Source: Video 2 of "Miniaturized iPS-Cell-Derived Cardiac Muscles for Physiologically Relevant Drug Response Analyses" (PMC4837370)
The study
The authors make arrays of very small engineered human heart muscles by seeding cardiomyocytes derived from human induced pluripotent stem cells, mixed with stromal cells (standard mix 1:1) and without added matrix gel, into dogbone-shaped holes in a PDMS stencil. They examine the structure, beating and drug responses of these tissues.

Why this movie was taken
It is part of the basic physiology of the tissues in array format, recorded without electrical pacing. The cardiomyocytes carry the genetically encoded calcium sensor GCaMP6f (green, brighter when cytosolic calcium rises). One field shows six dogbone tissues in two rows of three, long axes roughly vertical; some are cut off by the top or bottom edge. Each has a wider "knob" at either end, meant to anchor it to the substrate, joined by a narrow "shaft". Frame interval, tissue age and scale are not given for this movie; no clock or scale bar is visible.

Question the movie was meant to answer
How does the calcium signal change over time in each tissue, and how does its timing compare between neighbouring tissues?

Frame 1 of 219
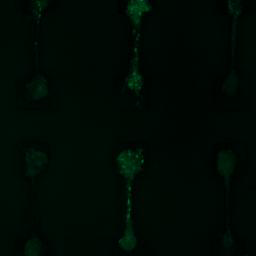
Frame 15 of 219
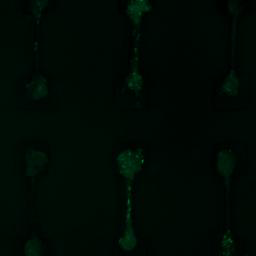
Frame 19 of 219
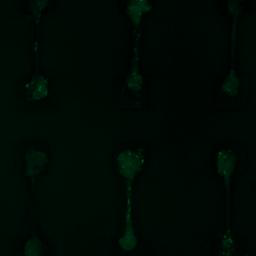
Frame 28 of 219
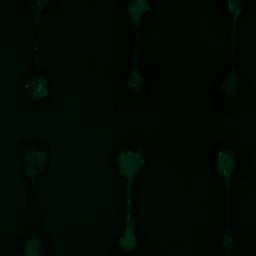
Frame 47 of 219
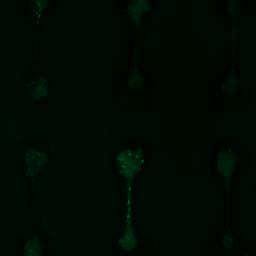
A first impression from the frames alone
The 'erratic' upper knob may be a 3:2 Wenckebach follower of the regular lower knob. Seen: the lower knob fires near 7, 42, 78, 116, 155 and 192, and the upper near 39, 84, 157 and 202. Note 18 favoured an erratic pacemaker because the 73-frame gap is shorter than two 45-frame cycles. Established knowledge: a pause shorter than two cycles is what Wenckebach conduction predicts, because the beat after the pause has a short delay. The lower beats at 78, 155 and 192 come about 39, 71 and 35 frames after the last upper beat and are followed after about 6, 2 and 10 frames. The lower beat at 116 comes only 32 frames after and is not followed. Inference: a recovery-limited path runs upward here, opposite to the upper right tissue. One exception is visible: the upper knob led by about 3 frames at 39-42, so it can probably also fire by itself.

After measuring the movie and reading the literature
Two ends of one micro-muscle beat separately
In one miniature human heart muscle the two ends light up with calcium at different rates, but so few beats were filmed that a pattern of one end following the other with skipped beats cannot be told from coincidence.

Whether one knob drives the other needs pacing, gap-junction block or cutting the shaft; none was done here, and four upper intervals cannot replace them. What follows is therefore about timing only.

The first reader saw correctly. In the lower-left micro-muscle the lower knob fires six times, every 35-40 frames, and the upper knob at 38.0, 84.1, 156.8 and 202.2. A fifth upper transient is already decaying at frame 1 and began about 10 frames earlier. The signal is not repeated, spliced or saturated, and bands of the knob agree. Set against Fig. 3D, the cycles are about 1.7 and 2.1 s.

The Wenckebach reading is not supported. Two of five upper beats have no lower beat shortly before them: one leads by 3.2 frames, and the pre-movie one falls far from either lower neighbour. A 3:2 rhythm should alternate short and long intervals; the order is short, short, long, short. Three followed beats do show lag shortening with recovery, and the missed beat has a short recovery, but an unrelated driver with random phase captures at least three of the four in-movie beats in 17-22% of runs, and 5 of 64 unconnected pairs pass the stricter recovery rule. One of these, the upper-left top knob, fits better than the true partner; it happens to fire nearly with the lower knob, so it shows that the test cannot discriminate, not that conduction is absent.

Several measurements cut the other way. Shuffled series pass the strict rule in only 2.9%. A 46-frame clock predicts three of four upper intervals within 3 frames but misses the 72.7-frame gap by 27, and on average does no better than a fixed lag. Equal short intervals would also arise in stable Wenckebach. The shaft is silent, but passive spread through stromal cells would not show. I favour two separate pacemakers, one with a slow beat (about 55%), over weak coupling with phase resetting (27%) and 3:2 following (12%).

In Video 1 all eight dogbones measured at both knobs contract one to one; in Video 2 knobs are out of step in four of six tissues. The paper reports only independence between tissues and its figures leave this tissue out; Fig. S2 shows a cardiomyocyte break in a canal without knobs. Heart-cell groups joined by fibroblasts that keep or lose synchrony are known (PMC3123623). What is left is small: in this movie some micro-muscles did not beat as one unit, the cause being untested.

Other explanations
1. Two pacemakers weakly coupled through the shaft, phase resetting or modulated parasystole: about 27%. For: allows the lead at 38, the near-coincidence 155.6/156.8 and one delayed interval. Against: the lower beat at upper-cycle phase about 0.70 (116.1) would delay by 27 frames, the one at about 0.75 (191.5) changed nothing. One event, not testable here.
2. Upward 3:2 Wenckebach conduction as proposed: about 12%. For: 3 of 3 followed beats have lag falling with recovery (1 in 6 by order alone), the unfollowed 116.1 has a shorter recovery than any followed beat, and the strict rule is passed in only 2.9% of shuffled series. Against: 2 of 5 upper beats not led, wrong interval order, 5 of 64 unconnected pairs pass. Entry direction into the upper knob: run, uninformative (bands within about 1 frame).
3. Codec artefact making the times: about 3%; several pixel bands agree.
4. Common mechanical or field trigger across the array: about 3%; tissues run at different rates, though the near-phase upper-left knob is unexplained other than by similar rate.

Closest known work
Nearest: PMC3123623 (opened in passages): cardiomyocyte groups joined through fibroblasts beat at separate rates, then synchronise and sometimes lose synchrony. Same: poorly coupled beating groups. Differs: single-cell agarose chip, not an engineered muscle.
PMC12900431 (opened in passages): phase resetting, N:M entrainment and modulated parasystole with hiPSC-CM spheroids; controlled stimulation.
PMC8178324 (opened in passages): two hES-cardiomyocyte clusters keep own intervals apart and synchronise when joined.
PMC10932571 (opened in passages): same micro-heart-muscle platform, conduction velocity and activation maps; no discordant knobs in passages read.
PMC5644204 (opened in passages): co-culture conduction slowing and block; no Wenckebach passage returned.
Left as new: only that knobs of one unpaced dogbone can be out of step (4 of 6 tissues in this movie). Literature search was by title and abstract, not exhaustive.

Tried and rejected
Whole-knob means were noisy; PC1-weighted pixels used instead. The shaft trace gave no usable beats. Dropped or narrowed on rechecking: near-equal short intervals as evidence for a clock; the slope of lag on recovery (two lags only); the unconnected upper-left knob as a decisive control, since it happens to fire almost with the lower knob. Phase concentration relative to the lower knob is 0.64 with 4 beats (null p 0.08) and 0.32 with the pre-movie beat. Upper-right tissue for comparison: 47.4->6.4, 39.2->8.5, 64.3->5.0, with 20.3 and 31.9 not followed: a better candidate, also only 3 followed beats. Neither movie contains a proven Wenckebach case as a positive control.

